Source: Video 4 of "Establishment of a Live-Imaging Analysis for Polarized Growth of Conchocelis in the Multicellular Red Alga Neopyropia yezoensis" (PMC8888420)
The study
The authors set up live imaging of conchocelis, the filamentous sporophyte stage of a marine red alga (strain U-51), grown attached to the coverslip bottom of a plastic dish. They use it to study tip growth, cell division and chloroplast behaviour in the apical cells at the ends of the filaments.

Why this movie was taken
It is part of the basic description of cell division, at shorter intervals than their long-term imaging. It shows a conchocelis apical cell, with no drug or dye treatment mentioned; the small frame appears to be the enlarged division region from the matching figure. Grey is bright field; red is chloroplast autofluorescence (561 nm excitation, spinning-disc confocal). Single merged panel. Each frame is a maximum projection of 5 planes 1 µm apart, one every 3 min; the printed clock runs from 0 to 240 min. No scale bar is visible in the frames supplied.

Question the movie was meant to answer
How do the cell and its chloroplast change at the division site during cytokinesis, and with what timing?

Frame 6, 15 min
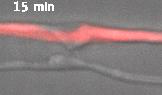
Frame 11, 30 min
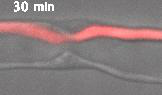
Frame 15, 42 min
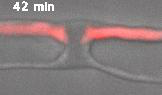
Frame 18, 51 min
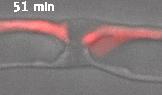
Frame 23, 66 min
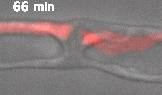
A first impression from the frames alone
Plastid and vacuole are interrupted in the same few minutes, and the plastid breaks at mid-cell, not at its own wall. Seen: at 30 min the vacuole is continuous and the plastid link is shallow. By 33 min the link is bent into a V reaching toward mid-cell, where it meets the opposite peak, and the clear compartment is pinched. By 39 min both are interrupted, and by 42 min the plastid ends have spread back toward the wall. Established: plastids divide by their own constricting ring. Inference: a centripetal collar may push the plastid inward and help sever it while splitting the vacuole, so two organelles could be partitioned by one mechanical event. The return of the ends suggests the bend was imposed by the collar. The vacuole could remain connected outside the imaged planes.

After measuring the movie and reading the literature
Vacuole space pinches, then the plastid breaks
In one filmed red-alga filament cell, cytoplasm bridges the clear vacuole-like space at 33 minutes and the single chloroplast, bent towards the cell middle, breaks 3-6 minutes later; whether the bridge causes the break was not tested.

The tests that would show cause (collar blocked, ring marker, vacuole dye, 3D) do not exist in this paper. What follows is a sequence in one cell, not a mechanism.

A conchocelis apical cell must share out one long plastid and a large clear compartment, presumably vacuole. The first reader proposed that an inward-moving collar cuts both in the same few minutes.

The pictures support an ordered version in 1 of 1 testable cell. Until 27 min the clear channel is 1.2-1.6 um wide. By 33 min cytoplasm spans it and bright-field range across the neck rises from 7-14 to 21-27 grey levels, although a second neck measure was not sustained. The plastid is still continuous at 33 and 36 min and broken at 39 min. Its thinnest-point content runs 494, 383, 247, 376, 135, 0 from 24 to 39 min: some thinning precedes the bridge, but unevenly, and a low value at 12 min recovered.

The bend is real: about 0.7 um inward, ending at about 0.4 of cell width. But nearly as deep dips occur at 3 and 12 min with the channel open. The "return" is weak evidence for release from a load: both ends rise at 42 min, the right one drops again by 48 min, and the gap does not widen.

Video 5, the only other division movie, agrees on place and not on the rest. The plastid parts between 190 and 200 min, again near mid-width (2 of 2 cells), but without a V and as the FM1-43 septum becomes complete. In Video 4 a septum line is reliable only from about 72-78 min, long after the break. So break before a visible septum holds in 1 of 2, and a thin early furrow could be missed. Fig 6C adds one cell in which the compartments nearly meet while labelled membrane is a peripheral ring: cytoplasm can reach the middle ahead of membrane, though no plastid link lies in view.

The source paper already says the furrowing septum separates the chloroplast, proposes physical cleavage, and names a division ring as the alternative. The passages read do not discuss the vacuole or the order. Its Fig 4B panel labelled 30 min appears to be the movie's 33-min frame, which blurs that order.

My reading is that convergent cytoplasm bridges the vacuole, probably displaces the plastid, and the plastid breaks last. Collar or furrow force and an intrinsic ring are about equally likely as the cutter. The useful remainder is a short sequence seen once; the mechanism is an open question already in print.

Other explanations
1. The plastid's own division ring, timed with cytokinesis (about 45%; may act together with the collar). For: content falls by 27-30 min, before the bridge; established biology; left open by the paper. Against: does not alone explain the inward shift; no ring imaged; the fall is uneven. Untested.
2. Ordinary plastid motility gives the V and the return (about 25% as the full account). For: bends of y 40.7 and 39.0 at 3 and 12 min without a bridge; right end rises then drops after the break. Against: steady inward move over 24-36 min coinciding with the bridge, and the deepest bend of frames 1-13.
3. Projection or focus: the vacuole stays joined outside the imaged planes (about 30% for a while after 33 min; under 5% for the plastid gap). For: 5 planes, no vacuole marker, one neck measure not sustained. Against: rounded ends persist and Fig 6C shows the same shape in 3 mid-cell planes.
4. A membrane or wall septum cuts the plastid (about 10% in Video 4 for a finished wall, higher for an unseen early furrow). For: Video 5, break as the FM1-43 septum closes. Against: Video 4 midline only from about 72-78 min.

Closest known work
PMC8888420 (opened; nearest): same movie, septum-driven plastid separation already stated and physical cleavage proposed. Left over as new: only the order in one cell (compartment bridged 3-6 min before the plastid parts), the inward bend, and plastid loss of continuity before a septum is visible in bright field.
Ueki et al. 2009 (not opened; cited in the source): chloroplasts divided in step with the furrow in spermatogonial cells of this species; different cell type.
PMC7169423 (passages opened): C. merolae furrows without an actomyosin ring, then ESCRT abscission; no test of a furrow severing a plastid in the passages read.
PMC5443833 (passages opened): in the cryptophyte Guillardia theta an FtsZ ring constricts the plastid, finished before cytokinesis starts; shows the intrinsic-ring rival.
PMC12462475 (passages opened): CURT1 and chloroplast division coordination in Chlamydomonas; related topic only.
PMC4164004 (abstract only): plastid division without FtsZ or dynamin.
Vacuole searches returned nothing on vacuole partition in red algae; open-access title/abstract search only. Cytoplasm bridging a vacuole before division (phragmosome) is established in plants, from general knowledge.

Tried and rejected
Simultaneous interruption: rejected at 3-min resolution in the one cell (33 vs 36-39 min).
Automatic vacuole-neck edge tracing: unreliable from 30 min on (5-7 px when the neck is visibly closed); replaced by the bright-field range with a control stretch.
Darkest-pixel neck measure: dropped as a continuity test, not sustained after 42 min.
Elastic recoil of the ends: not supported.
Video 5 bright field as a vacuole clock: too low in contrast and confounded by plastid and projection. FM1-43 crossing the projected width by about 120 min could be a ring seen in projection, so it is not used as a delay.
Gap values at 63, 72, 75 min: red near the upper wall breaks end-tracing; unused.
A last literature search was refused, limit reached.

